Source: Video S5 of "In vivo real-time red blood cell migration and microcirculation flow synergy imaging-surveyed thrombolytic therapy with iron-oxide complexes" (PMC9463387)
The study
The authors combine label-free capillary microscopy (CM) with laser speckle blood flow imaging to follow red blood cell movement and blood flow in a thrombosis model in living, anaesthetised ICR mice, with and without thrombolytic drugs. A leg vessel is exposed through an incision and wrapped for 3-5 min with filter paper soaked in 20% ferric chloride.

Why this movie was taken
It is one of a series from the group given ferric chloride but no drug, filmed with CM before application and at 10 min, 1, 2, 6 and 12 h after; this one is the 6 h time point. There is no dye or fluorescent marker. Light at 420 nm, which red blood cells absorb, is viewed through crossed polarizers, so blood should look dark on a grey background. Single greyscale view; no clock, scale bar or labels in the frames shown. The camera records at 60 frames per second; the playback rate and the scale of this file are not stated.

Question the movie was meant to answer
6 h after ferric chloride, is there any movement of red blood cells in the vessel, and if so where and how fast?

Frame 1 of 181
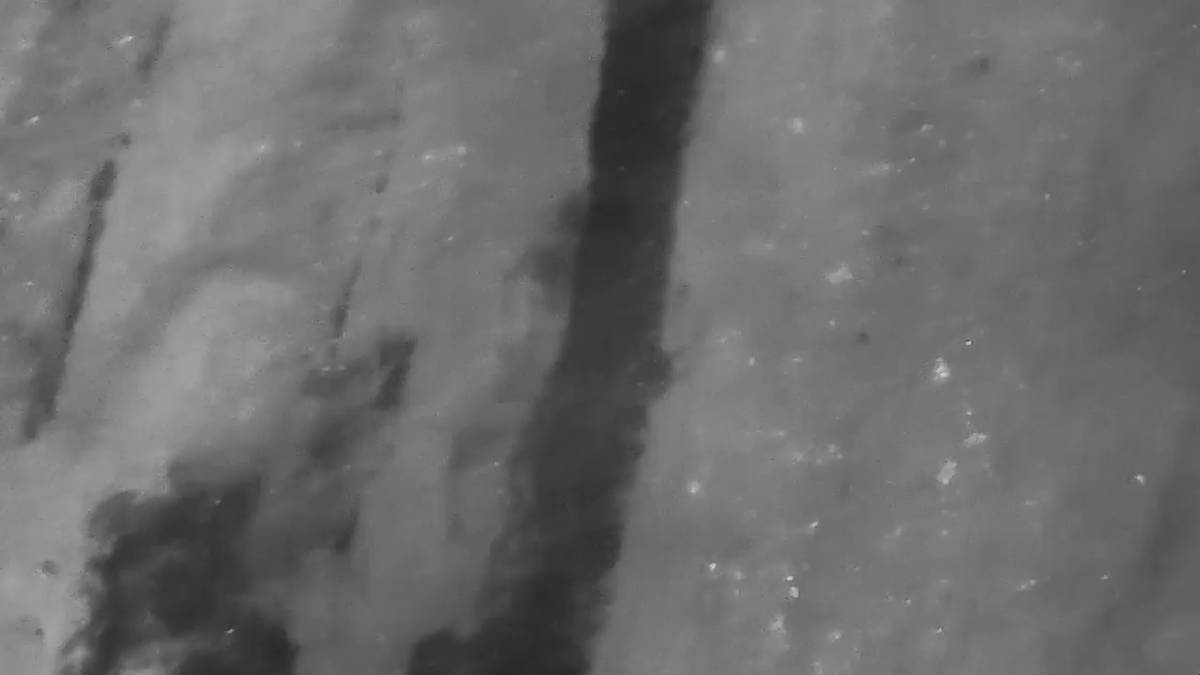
A leg vessel in a living mouse, with its smaller neighbours, is being filmed 6 h after ferric chloride injury and with no thrombolytic drug. Normally the heart drives red cells through such a vessel, while intact endothelium keeps platelets and clotting factors quiet. Ferric chloride is known from other work to strip that lining, partly through red-cell lysis and haemoglobin oxidation, so platelets and coagulation are activated [PMC4116643]. The question here is whether any red cells still move.

Haemoglobin absorbs the 420 nm light, so darkness reports where red cells are, not whether they flow; platelets and fibrin would add little contrast. The main vessel is dark along its whole visible length, so red cells still fill it, either as slow or stagnant blood or trapped in a red-cell-rich clot. No pale plug interrupts the column. Its lower part is broader and its margin ragged, with dark material beside it; a joining branch and leaked blood would look alike here. A large irregular dark patch in the neighbouring tissue probably marks blood that escaped through injured walls. The thin vessels alongside hold red cells only in broken segments, suggesting patchy perfusion or stasis, unless they dip out of focus. One frame cannot show flow; later frames must decide that.

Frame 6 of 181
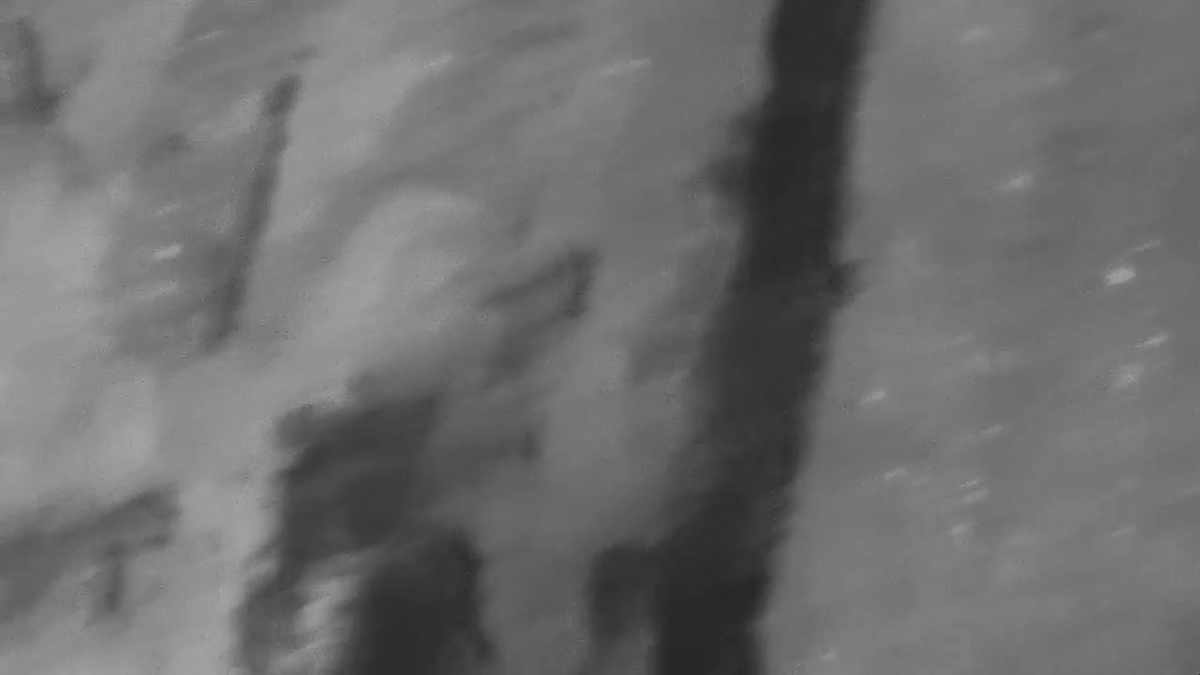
The leg tissue is being carried diagonally as one piece, across the main vessel and also along it, and this is not blood flow. After a slow start, the main vessel, the neighbouring small vessels, the dark patch and the surface specks all slide together by about two vessel widths, more than one of them along the vessel, and they are still moving at the end. A shift of the animal, the stage or the field of view fits a one-way slide this large at least as well as a breath or muscle twitch.

The small projections on the main vessel's wall and the dark material beside it keep their places along the vessel, and the patch travels with the tissue and shows no sign of spreading. Within the vessel, the red-cell column stays continuous and nearly uniform, with no cell cluster or gap that can be followed relative to the wall. That fits stasis or clot but does not prove it, since motion blur would hide slow or fine-grained flow. Blur also explains why the thinnest vessel fades; it need not have emptied. A branched dark structure entering the field was simply outside it before.

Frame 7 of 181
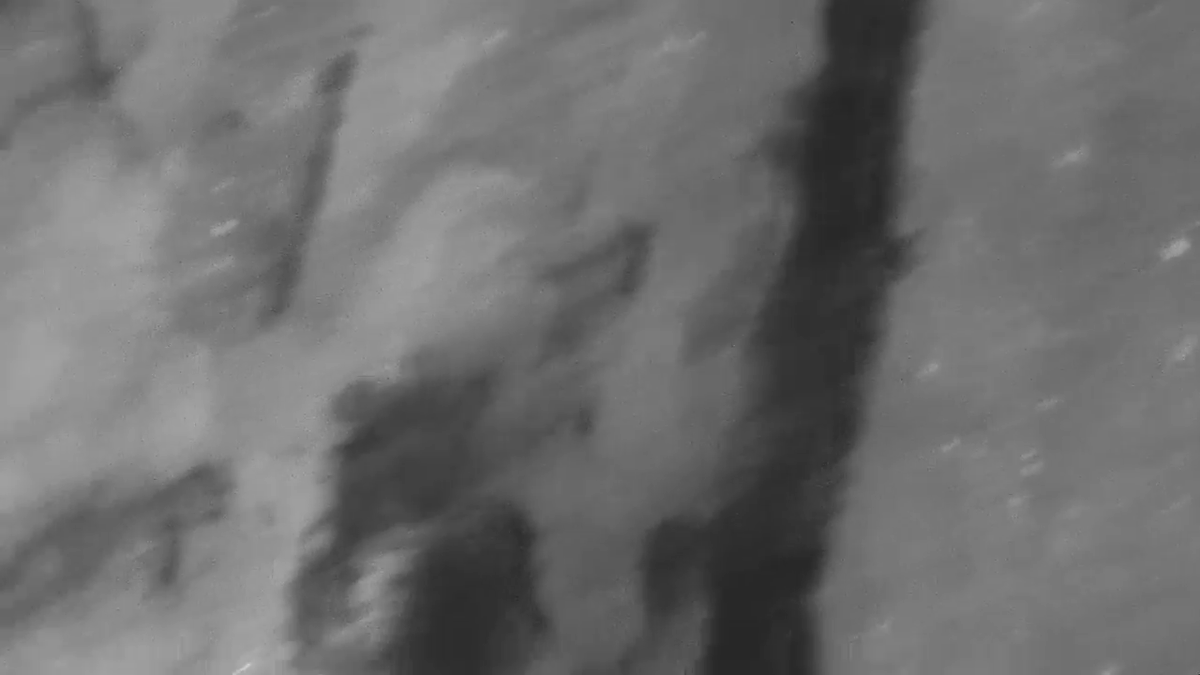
The limb tissue is still being carried in the same direction, and no blood movement shows against it. In this single frame step the main vessel, the small vessels, the dark patch and the surface specks all shift by nearly the same amount, a little over half the main vessel's width. The vessel keeps its calibre and the tissue hardly deforms, so a shift of the whole limb, stage or field fits better than arterial pulsation or a local muscle twitch.

Measured against their own walls, the red cells show no detectable displacement. The main column stays continuous, its wall projections hold their places, and the ends of the broken red-cell segments in the thin vessels neither advance nor retreat. That is compatible with stasis or clot, but one blurred step is too short to exclude slow flow, or fast flow in a column too uniformly dark to reveal individual cells.

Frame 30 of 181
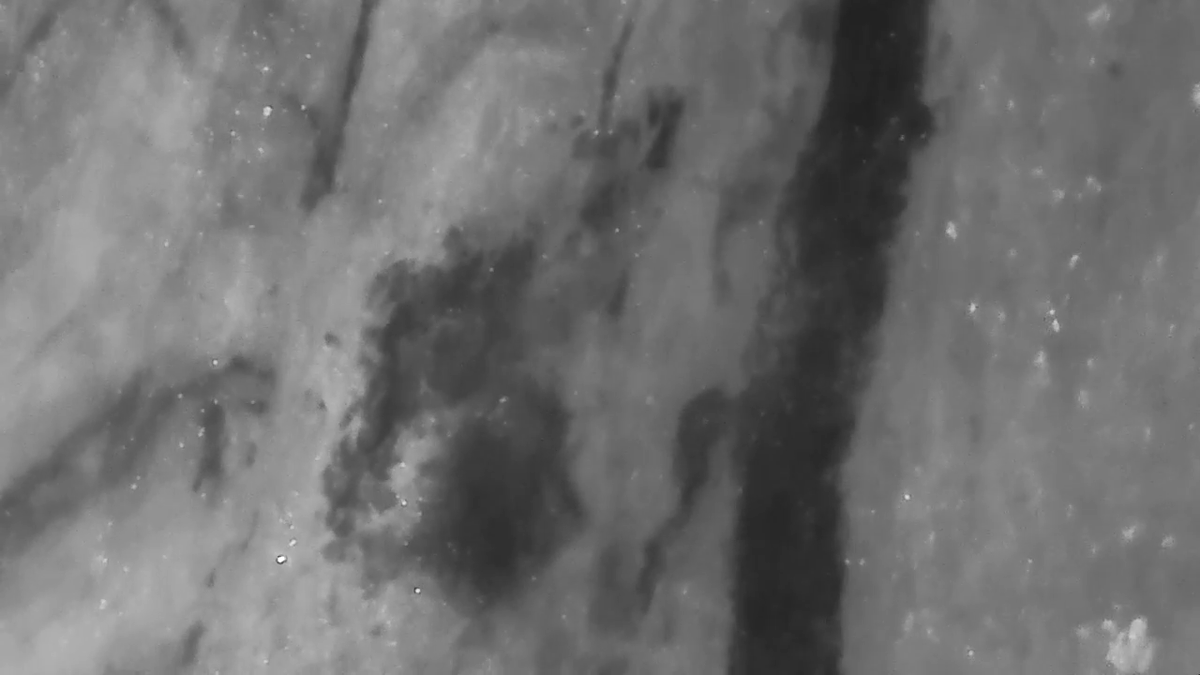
The leg tissue moves in jerks, and the red cells move only with it. The shift already under way ends, the tissue eases partly back across the vessel by about a third of its width, then a second quick push carries it sideways and along the vessel before it settles. The two pushes differ in size and the tissue does not return to its starting place, so a shift of the limb, stage or field is at least as likely as breathing.

Because part of this shift runs along the vessel, it could pass for flow; however, the wall projection and the dark column move together, with no cells seen passing the wall. In the sharper views, the broken red-cell segments keep their ends, and the thinnest vessel reappears, so it had not emptied. The clumped, ragged patch keeps its outline, as clotted, leaked blood would. The dark material beside the lower vessel now tapers into a thin, curved tail, so it is more likely a small blood-filled branch than a leak. Stasis gains support, though the uniform main column could still hide flow.

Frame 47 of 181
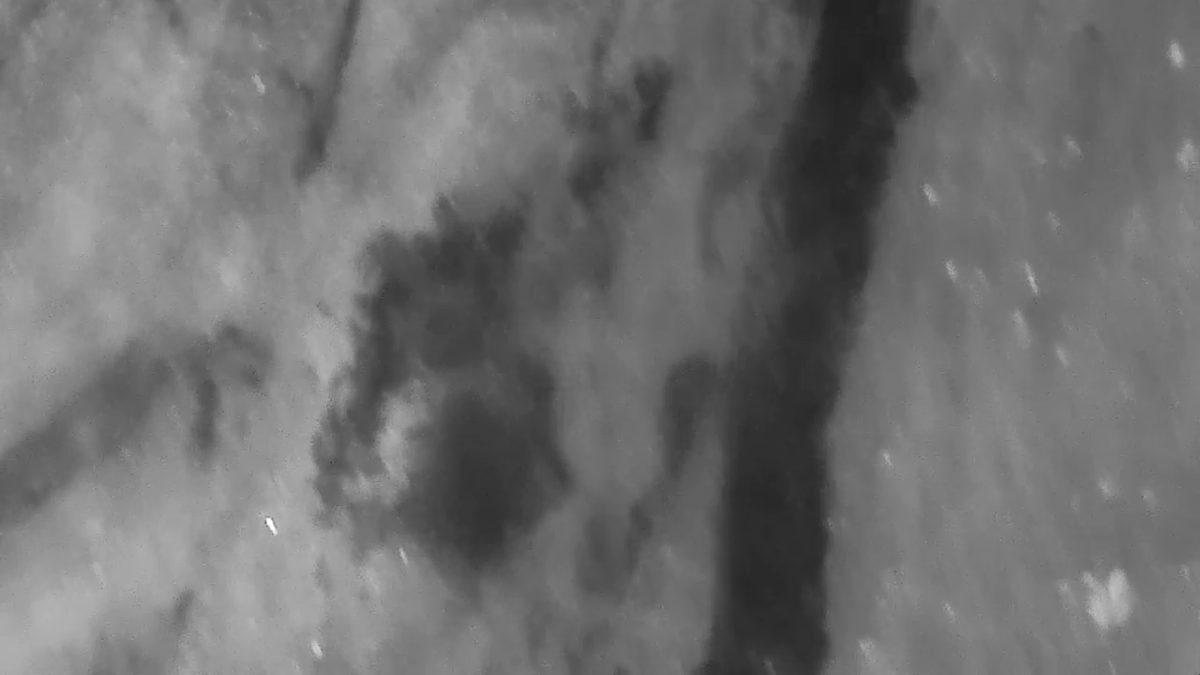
The limb now rests for most of the interval, giving the clearest test for flow so far, and the red cells still show no movement of their own. While the tissue is almost still and sharp, no gap or cluster travels along the main column, and its faint mottling stays within about one per cent of the vessel's width of its place on the wall. The small side branch keeps its curved shape, and the broken segments in the thin vessels neither refill nor empty. The ragged patch keeps every lobe of its edge, so its red cells are probably held in clot, with fibrin as the likely binder, rather than in free-flowing blood. Fine or deep flow in the dark main column could still be concealed.

At the end a sudden jerk carries vessels, patch and surface specks together, mostly along the main vessel; the matching streaks of the specks identify it as tissue motion. The lower part of the field shifts farther than the upper part, while the two sides differ less, as row-by-row camera readout of an accelerating jerk would produce. It therefore gives no evidence that the tissue stretches, and a single jerk after a rest does not tell breathing from a bump to the limb or stage.

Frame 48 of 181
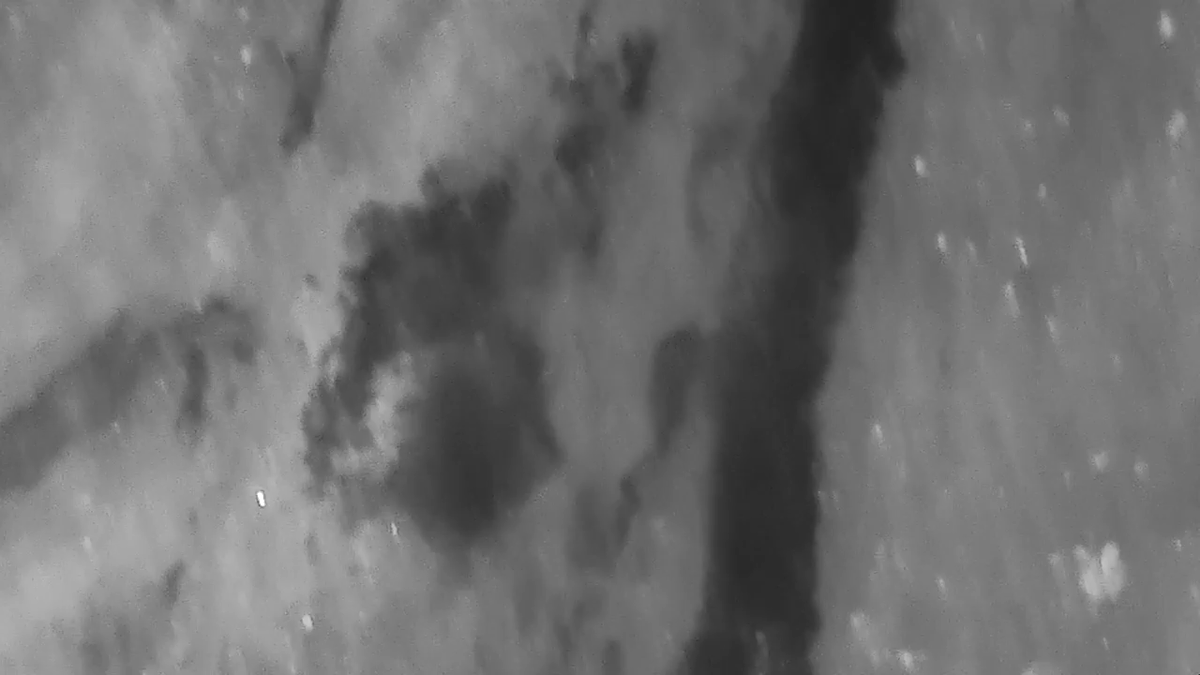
The limb is still being carried by the same jerk, and the red cells ride with it rather than flowing. In this single step the main vessel, its small side branch, the ragged patch and the surface specks all move by about a quarter of the main vessel's width, mostly along the vessel. The shift is nearly equal on both sides, so the tissue moves as a block; a push on the whole limb, whether from a breath or from handling, or a stage shift explains it.

The red-cell column keeps its width and its wall projection, with no gap or cluster sliding past the wall. The patch keeps its lobes and pale inner gap despite the jolt, as expected if clot holds its red cells together. A small dark spot beside the patch becomes clearer as blur lessens, so it need not be a newly arrived cell. Stasis remains likely, but one step cannot exclude flow hidden in the uniformly dark column.

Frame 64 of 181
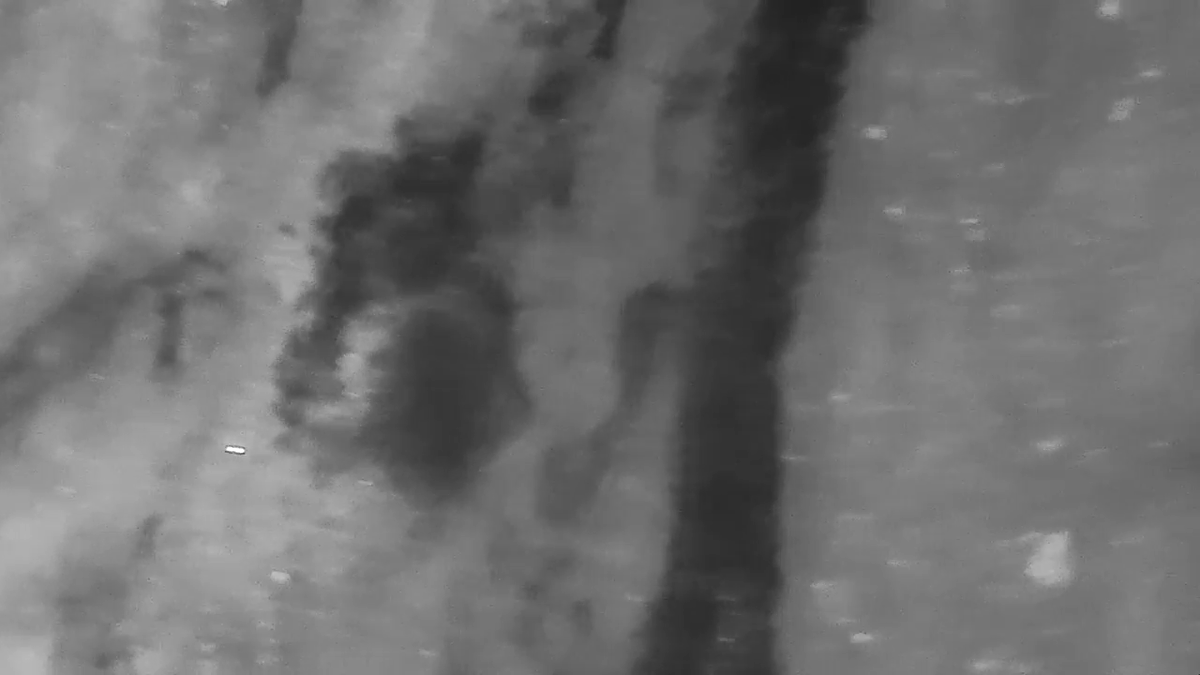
The limb rests again between two jerks, and the red cells still show no movement of their own. The jerk along the main vessel ends quickly. During the nearly still, sharp stretch that follows, no gap or cluster passes along the column, the side branch keeps its curve, and the thin vessels' broken segments neither fill nor empty. A new push then moves everything across the vessel, with the surface specks streaking the same way, so it cannot be mistaken for flow. The change of direction without a return fits a single repeating breath less well; a limb or stage shift probably contributes.

The ragged patch now reveals a rounded dark lump within its upper part, fixed in place throughout the rest, as expected if clot holds its red cells. However, ferric chloride also absorbs violet light, so iron residue or chemically altered blood could contribute to its darkness. Stasis gains support, but flow hidden in the main column remains possible.

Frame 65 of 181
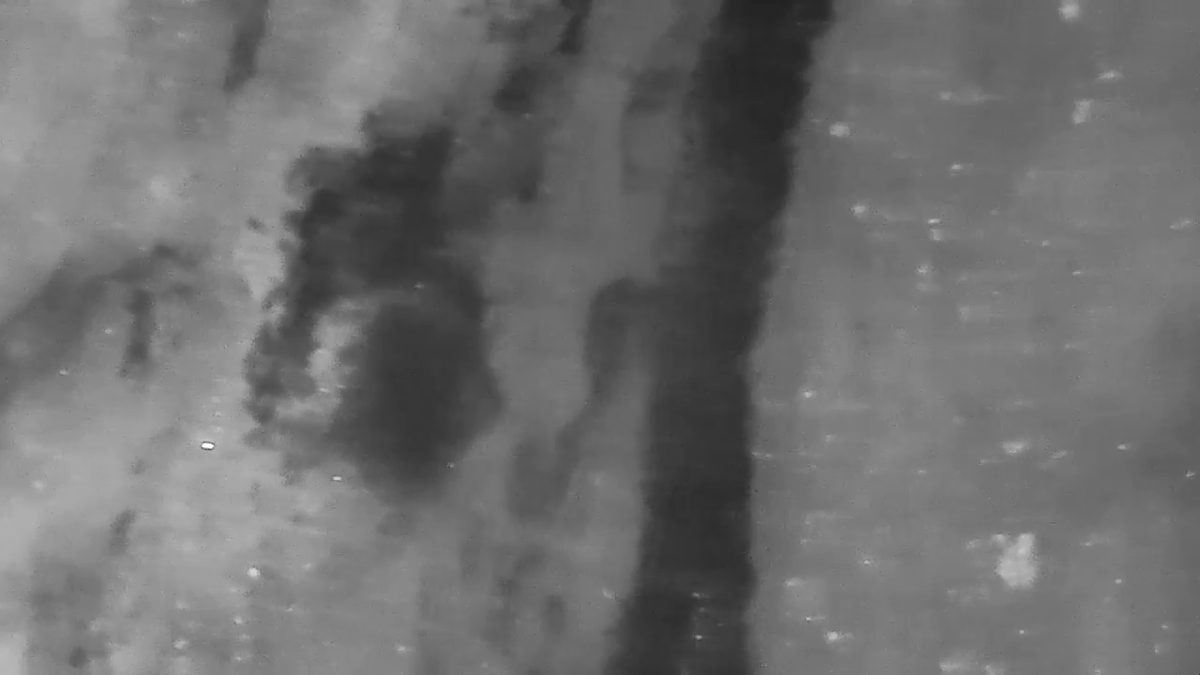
The limb is still being pushed across the main vessel's axis, and the red cells are carried along without visible flow of their own. In this one step the main vessel, its side branch, the ragged patch and the surface specks all shift the same way by about a third of the main vessel's width. The part toward the upper end of the vessel moves somewhat farther than the lower end, so the soft tissue may be shearing slightly, although row-by-row camera readout could mimic this.

No gap or cluster passes along the red-cell column, and the broken segments keep their ends. The patch holds its lobes and the pale gap bordering its smooth, dark lower part, which fits cohesive clot or blood confined by tissue. The rounded lump I noted in its upper part now merges with its surroundings, so blur or compression may have exaggerated it. Stasis remains likely, but this step adds little new evidence.

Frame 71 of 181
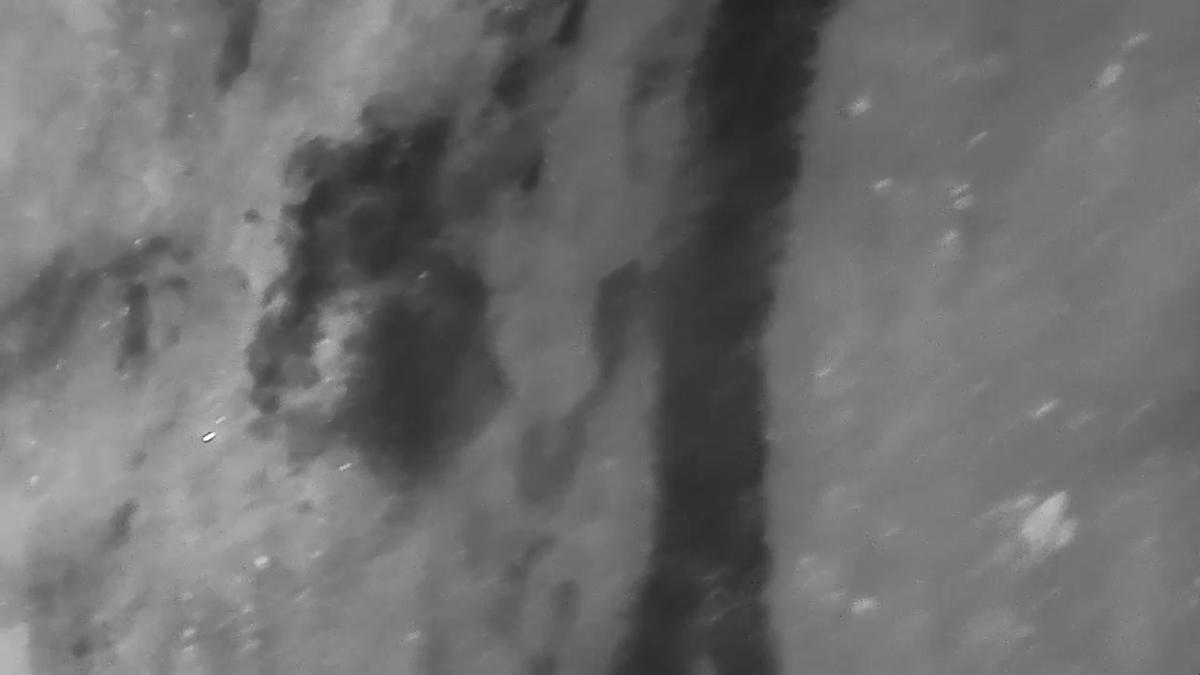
The leg tissue comes almost to rest and is then pulled again, this time stretching unevenly, while the red cells still show no flow of their own. The push across the vessel fades, and for a few nearly still, sharp frames no gap or cluster passes along the main column; the side branch stays filled and attached at the same point. A new jerk then carries the tissue diagonally, partly along the main vessel.

In this jerk the tissue beyond the main vessel moves farthest, about a third of the vessel's width, the vessel less, and the tissue beyond the ragged patch hardly at all. The soft tissue is therefore stretching or pivoting: row-by-row readout cannot explain a difference from one side of the vessel to the other, nor can a simple stage slide. A breath, a muscle or traction on the exposed limb could pull it; the movie does not tell these apart. The side branch looks slimmer as it shifts, more likely from deformation or blur than from emptying.

The rounded lump in the patch reappears in sharper frames, so it is probably real. Stasis remains likely, though unproven.

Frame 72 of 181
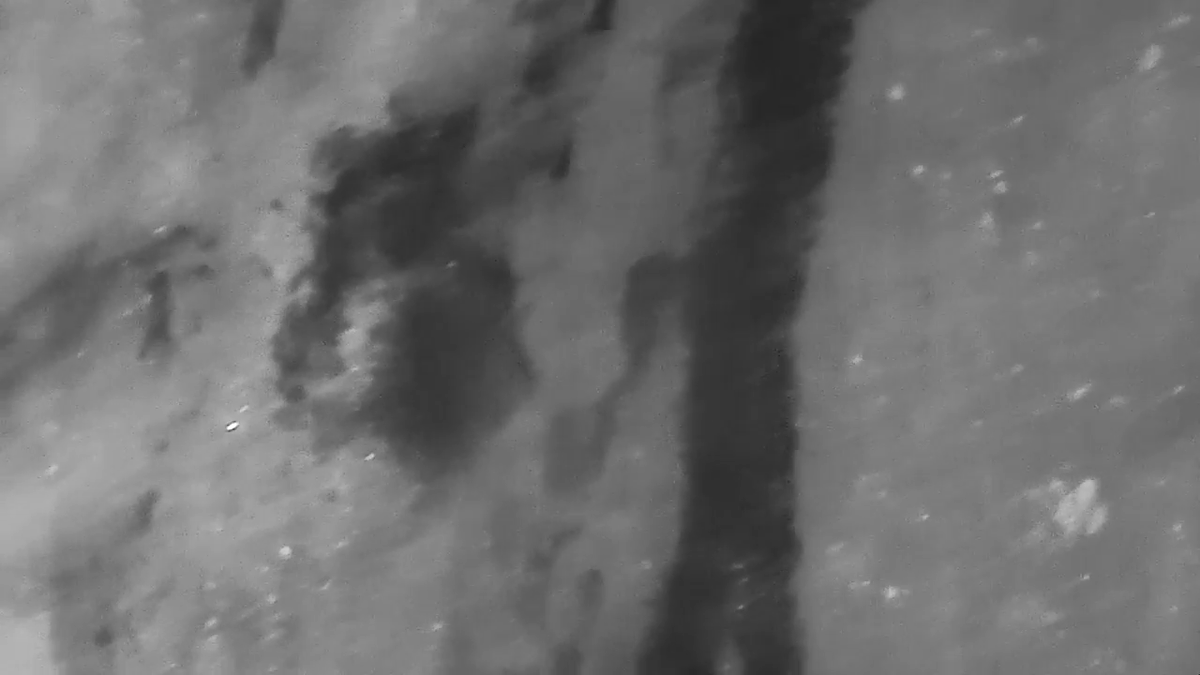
The limb is still being pulled diagonally, mostly across the main vessel, and the red cells travel with it rather than flowing. The main vessel shifts by about a quarter of its width. The tissue on the patch side, which hardly moved at the start of this jerk, now follows, although it still moves less than the tissue beyond the vessel. The pull therefore probably begins on the far side and spreads through soft, stretchable tissue, as breathing or muscle tugging on the exposed limb could do; a stage slide would not explain the unequal shift.

Measured against their walls, the red cells show no displacement: no gap or cluster passes along the column, and the small bright flecks over its lower part move with the vessel surface. The side branch again looks fuller where it meets the main vessel, so its earlier slimming was probably blur or deformation, not emptying. The patch keeps its lobes and pale gap. Stasis remains likely, but this single step cannot exclude hidden flow.

